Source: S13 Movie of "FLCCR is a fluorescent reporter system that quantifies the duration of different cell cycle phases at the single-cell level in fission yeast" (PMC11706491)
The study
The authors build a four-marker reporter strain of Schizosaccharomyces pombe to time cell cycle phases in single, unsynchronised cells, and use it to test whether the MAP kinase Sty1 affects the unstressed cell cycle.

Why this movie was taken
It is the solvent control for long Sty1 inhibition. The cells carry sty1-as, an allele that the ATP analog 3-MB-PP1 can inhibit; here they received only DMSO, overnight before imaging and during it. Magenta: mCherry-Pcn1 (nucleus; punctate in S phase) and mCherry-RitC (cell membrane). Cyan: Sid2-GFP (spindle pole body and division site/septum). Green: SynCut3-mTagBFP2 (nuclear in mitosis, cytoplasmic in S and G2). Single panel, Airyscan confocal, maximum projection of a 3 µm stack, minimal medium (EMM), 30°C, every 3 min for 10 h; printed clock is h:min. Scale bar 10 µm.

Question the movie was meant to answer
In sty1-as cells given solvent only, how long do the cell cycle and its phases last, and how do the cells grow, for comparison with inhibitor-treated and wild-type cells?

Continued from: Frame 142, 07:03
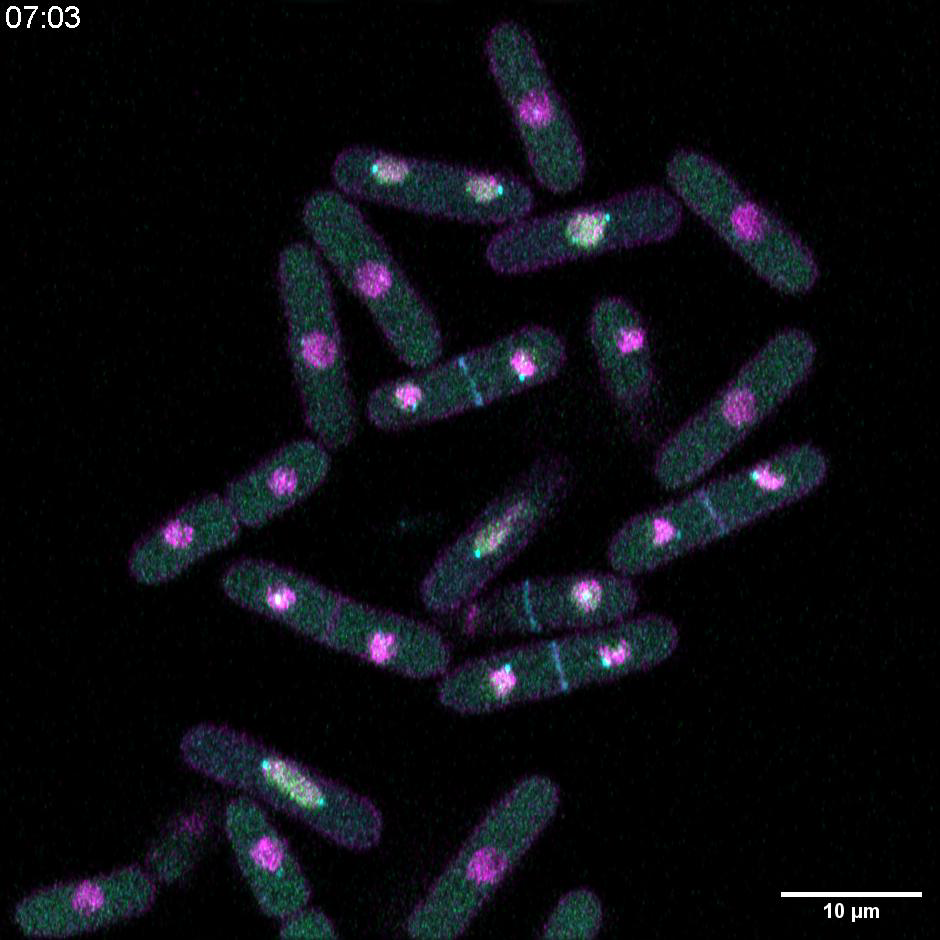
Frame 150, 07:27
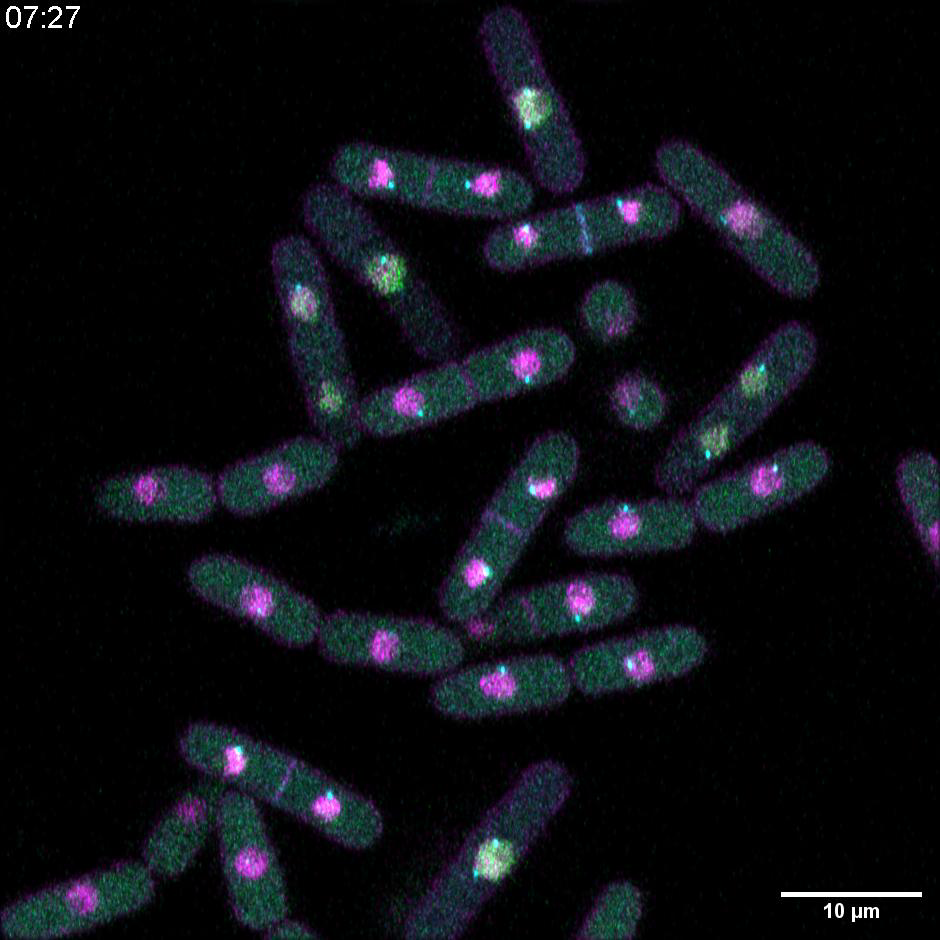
The third wave has now reached nearly all the remaining long G2 cells, while its leaders finish cytokinesis. The left of the two upper-left G2 cells and the right-hand cell concentrated SynCut3 in their nuclei by 07:12, had stretched nuclei by 07:24 and separated ones by 07:27. This takes about 15 minutes, with nuclear division itself within one 3-minute frame. The other upper-left, top and bottom cells are filled with nuclear SynCut3, and the upper-right cell is just accumulating it, as CDK1 activity probably rises.

The central tilted cell carried Sid2 first at its cortical edges at 07:12, then across the division site at 07:15; membrane remains there now. This again fits a septum growing inward. Older septated cells have parted, and their clumped Pcn1 is becoming rounder, suggesting S phase is ending.

The short profile beside them was one half of a dividing cell: both daughters lay flat at 07:12, then parted and tipped upright, so their round outlines are end-on views.

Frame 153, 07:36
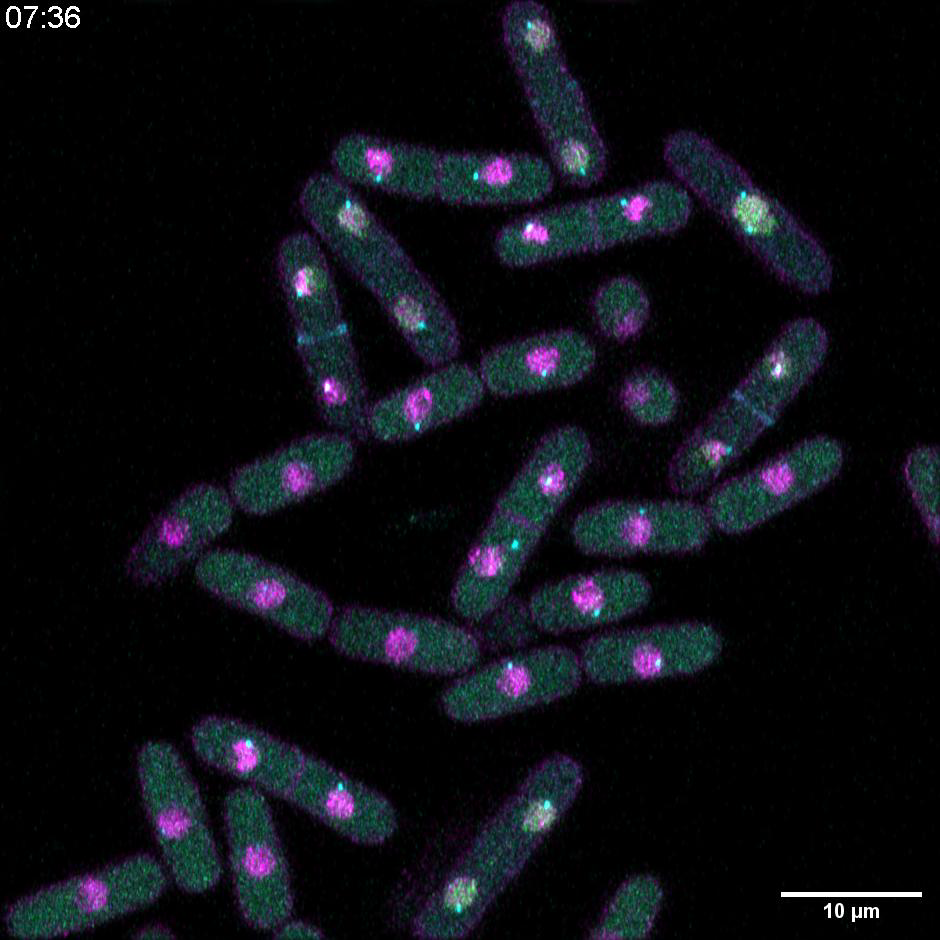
The third wave now passes from anaphase into cytokinesis. The top, bottom and right-hand member of the upper-left pair have all divided their SynCut3-filled nuclei. In the top cell the SPBs moved from about 4 µm apart at 07:30 to about 11 µm now, roughly 1 µm per minute, consistent with spindle elongation in anaphase B pushing the nuclei toward the tips. Faint Sid2 spots may already flank its middle. The upper-right cell is still before anaphase, with intense nuclear SynCut3 and SPBs on opposite sides of its nucleus.

The two cells whose nuclei were separate at 07:27 now carry Sid2 across the division site. In the left one it appeared at the cortical edges at 07:30 and spanned the site by 07:33, as SynCut3 faded from the nuclei and Pcn1 became compact, consistent with falling CDK1 activity followed by S phase.

The older septating cell near the top lost medial Sid2, leaving membrane, while the pair below has parted. A lower-left cell lies flat again and is in G2.

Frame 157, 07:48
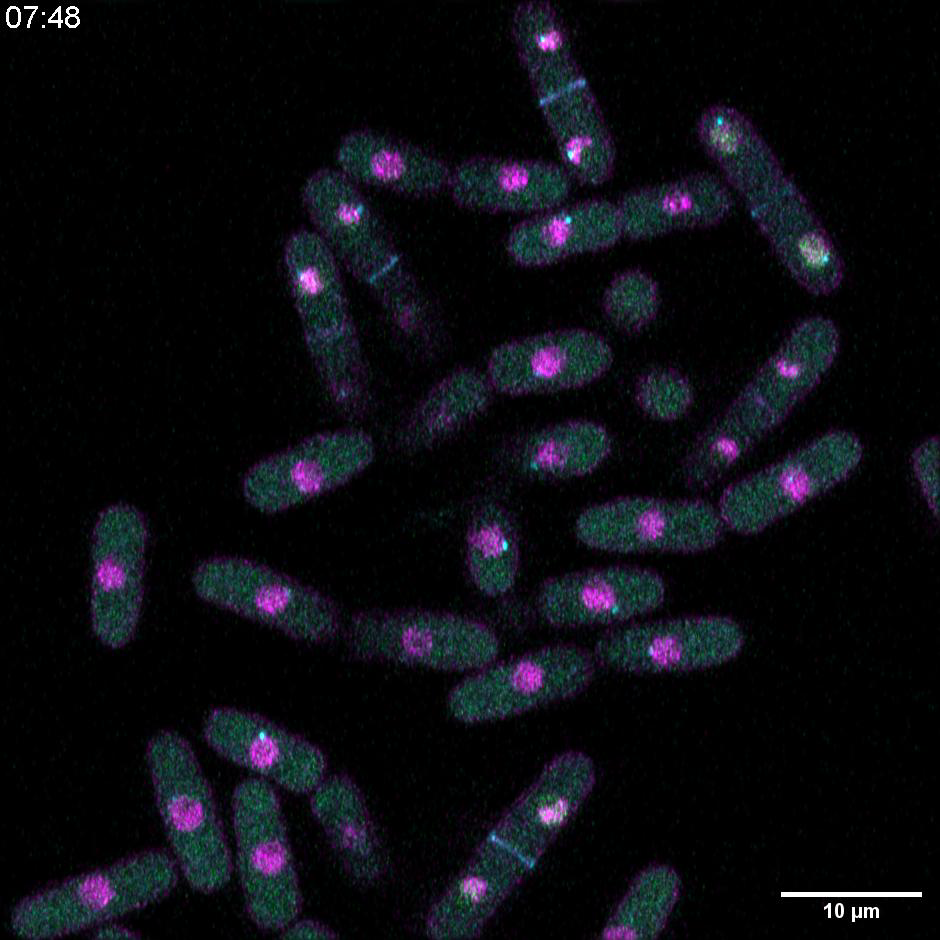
The last undivided cell of the third wave has gone through anaphase, while those ahead of it build septa or split. In the upper-right cell the nucleus stretched at 07:39 and had divided by 07:42. Its SPBs moved from about 3.5 µm apart to 12 µm in nine minutes, again about 1 µm per minute, so spindle elongation is consistent between cells. Faint Sid2 now marks the cortical edges of its division site.

In the top cell, the suspected Sid2 spots are confirmed: Sid2 was clearly medial by 07:39 and now spans the site, as in the bottom cell and the right-hand upper-left cell. SynCut3 has drained from the top cell's nuclei, leaving compact Pcn1. The two slightly older septating cells lost medial Sid2 after roughly 15 minutes, keeping membrane there.

The central cell bent at its septum at 07:42 and had parted by 07:45, probably as wall-digesting enzymes weakened the junction and turgor rounded the new ends. Newly parted neighbours then swing or tilt, so their shortened profiles are not shrinkage.

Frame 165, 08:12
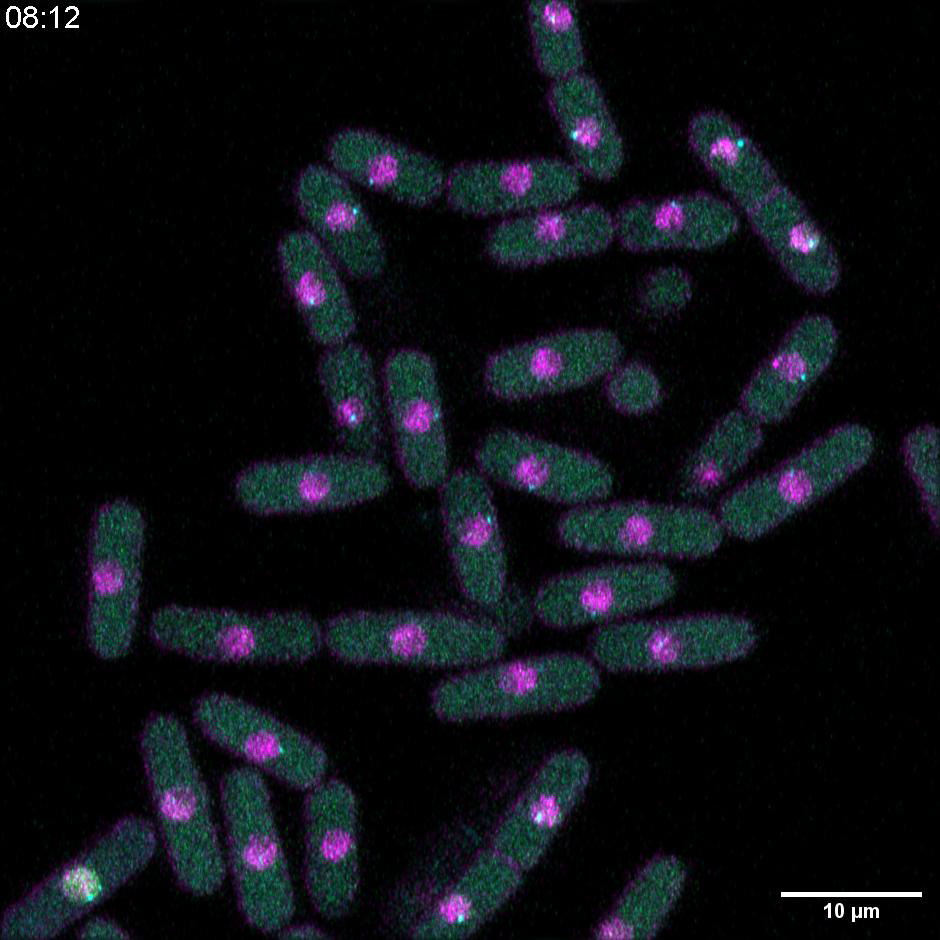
The third wave is finishing cytokinesis, and a new one is just beginning in the lower-left corner. In the upper-right cell, Sid2 grew from cortical edges to a full band by 07:51, as expected if the septum closes inward. SynCut3 had left the nuclei by 07:57, consistent with falling CDK1 activity, and Sid2 was fading from the site by 08:03. Membrane remains there, with compact Pcn1 suggesting S phase. The top cell lost medial Sid2 by 07:57, bent at its septum by 08:09 and has now parted, so separation trails Sid2 loss by roughly 15 minutes.

The corner cell, a daughter of the bottom-left cell, had nuclear SynCut3 by 08:09 and now shows it strongly. Its nuclear signal climbed from faint to fourfold in about 9 minutes, whereas its mother took about half an hour over the same rise, so CDK1 activity probably rose faster in the daughter. From one strong nuclear signal to the next, its cycle took about 2 h 20 min.

Flat-lying younger cells gained about 1–1.5 µm, with even Pcn1 and cytoplasmic SynCut3, fitting G2 growth. Several central daughters swung or flattened, so their larger apparent lengthening is not growth.

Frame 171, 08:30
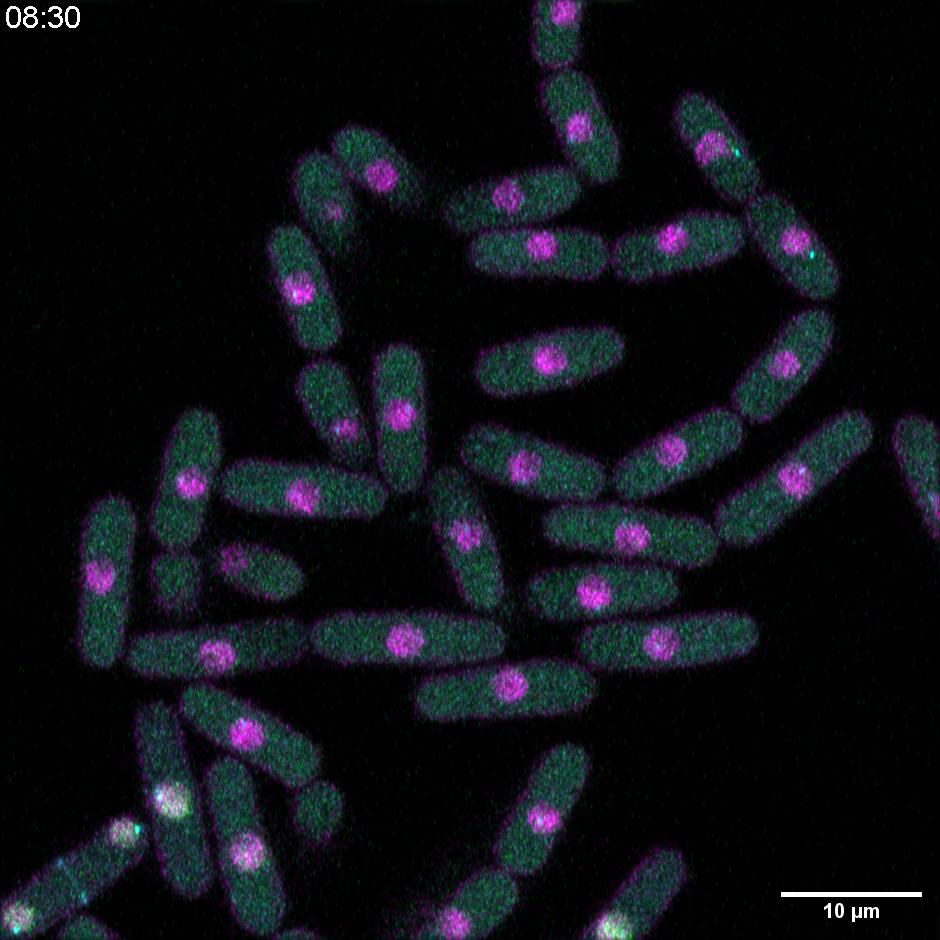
The fourth wave now has one cell in late anaphase and two more entering mitosis, while most of the colony still grows in G2. The corner cell's SynCut3-filled nucleus was stretched by 08:21 and had divided by 08:24, about 15 minutes after SynCut3 first became strongly nuclear. Its mother's nuclei separated at 06:12, so it took only about 2 h 12 min between nuclear divisions. Its SPBs are now about 11 µm apart near the cell tips, and Sid2 has just appeared at the two cortical edges of the division site. SynCut3 is still in the nuclei, so Sid2 reaches the middle before CDK1-driven import has been fully reversed; in other fission yeast, Sid2 arrival and the first septum material likewise appear during anaphase, before mitotic exit (PMC5993333).

Its neighbour concentrated SynCut3 from about 08:24, at roughly 14 µm, and the bottom-edge cell has followed.

The last two septated cells have completed separation, the lower by 08:21 and the upper-right by 08:27. Pcn1 in many younger nuclei has become rounder and more even, suggesting S phase is ending. The central G2 cells that stayed flat gained about 1 µm. The newcomers on the left entered the imaged stack already formed, so they are not new births.

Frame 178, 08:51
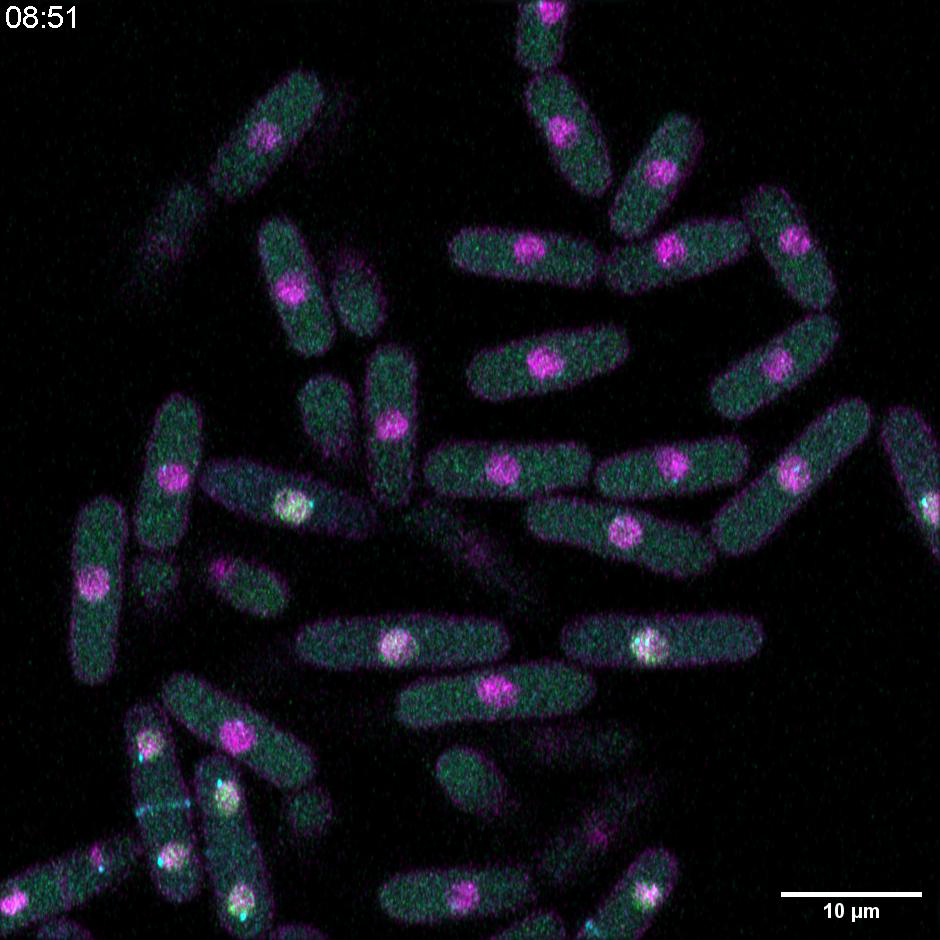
The fourth wave is carrying its lower-left leaders through cytokinesis while CDK1 activity probably rises in more G2 cells. In the corner cell, Sid2 spanned the division site by 08:33 and is now gone, leaving membrane. SynCut3 has left its nuclei and Pcn1 is compact and bright, consistent with S phase starting before the daughters part.

Its neighbour stretched its nucleus at 08:42, separated it by 08:45 and now has Sid2 across its middle. The next cell follows about 3–6 minutes behind: its nuclei moved from roughly 4 to 7.5 µm apart in the last three minutes, again about 1 µm per minute, as expected for anaphase B. The bottom-edge cell also divided its nucleus.

New entrants concentrated SynCut3 from about 08:45–08:48. The roughly 14 µm cell leads its 15 µm neighbour, so length still does not strictly set the order. The flat central cell gained under 1 µm, fitting G2 growth, while several fading or shortened neighbours have tilted rather than shrunk.

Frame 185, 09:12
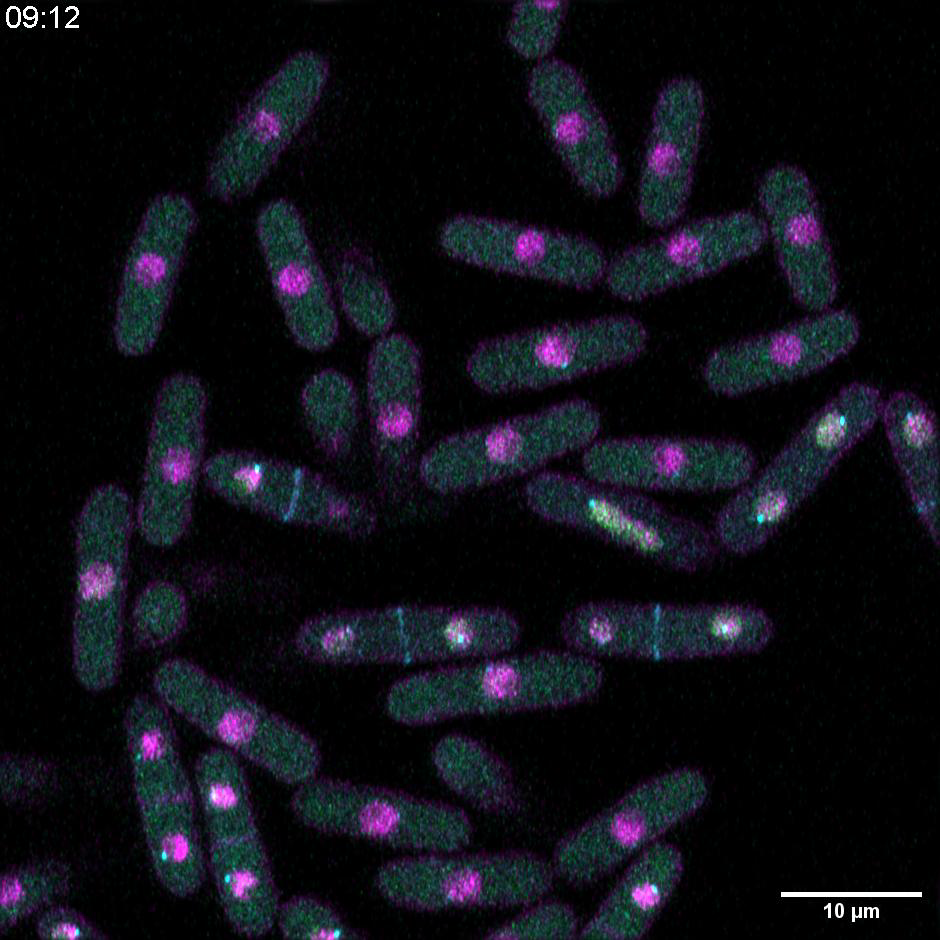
The fourth wave spreads into the centre and right of the colony, with CDK1 activity probably rising in each cell shortly before anaphase. The two long cells lying end to end stretched their nuclei by 09:00 and had separated them by 09:06. Sid2 now spans both division sites, having appeared slightly earlier in the 14 µm leader. The smaller cell to their left was about 6 minutes ahead, with Sid2 across its middle by 09:06.

On the right, two cells concentrated SynCut3 from about 08:57–09:00. The longer has now separated its nuclei; the other is in anaphase, its SPBs about 5 µm apart around one continuous, stretched nucleus, as expected in closed mitosis.

The lower-left pair kept Sid2 at the division site for roughly 15 minutes, then lost it, leaving membrane. Their bright, compact Pcn1 and cytoplasmic SynCut3 suggest S phase during septation.

Flat G2 cells gained about 1 µm. One near 15 µm still keeps SynCut3 cytoplasmic, so its size alone has not triggered entry. The new lower cells tilted into the stack.

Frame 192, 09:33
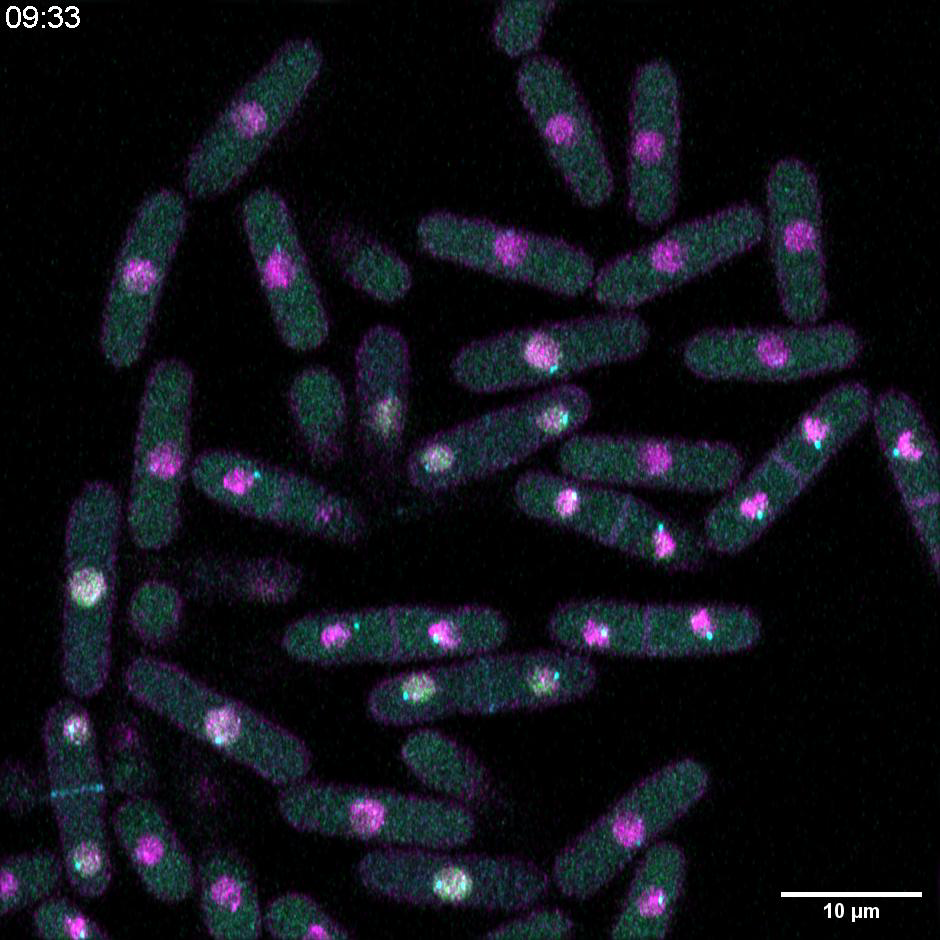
The fourth wave keeps recruiting G2 cells as its earlier members septate. The 15 µm cell that had kept SynCut3 cytoplasmic and a central cell of about 13–14 µm both began nuclear accumulation by 09:15, stretched their nuclei at 09:27 and had divided them by 09:30. The first was therefore on the verge of entry at the last note. It now shows faint Sid2 at the cortical edges of its division site, whereas the central cell's nuclei are about 8.5 µm apart without clear medial Sid2.

On the right, the anaphase cell separated its nuclei by 09:15. Sid2 spanned its middle by 09:24 and has nearly gone, leaving membrane and clumped Pcn1, consistent with S phase during septation. The end-to-end cells have reached the same state, and the older lower-left pair of septated cells parted at about 09:24.

SynCut3 is now strongly nuclear in the far-left and bottom cells and rising in two others, as CDK1 activity probably increases. Upper cells gained about 1 µm in G2. The septating lower-left cell tilted into the stack at 09:21 while still before anaphase, its SynCut3-filled nucleus rounded between two SPBs. It stretched at 09:24, divided at 09:27 and has Sid2 across its middle now, so nuclear division and Sid2 recruitment took about 9 minutes.

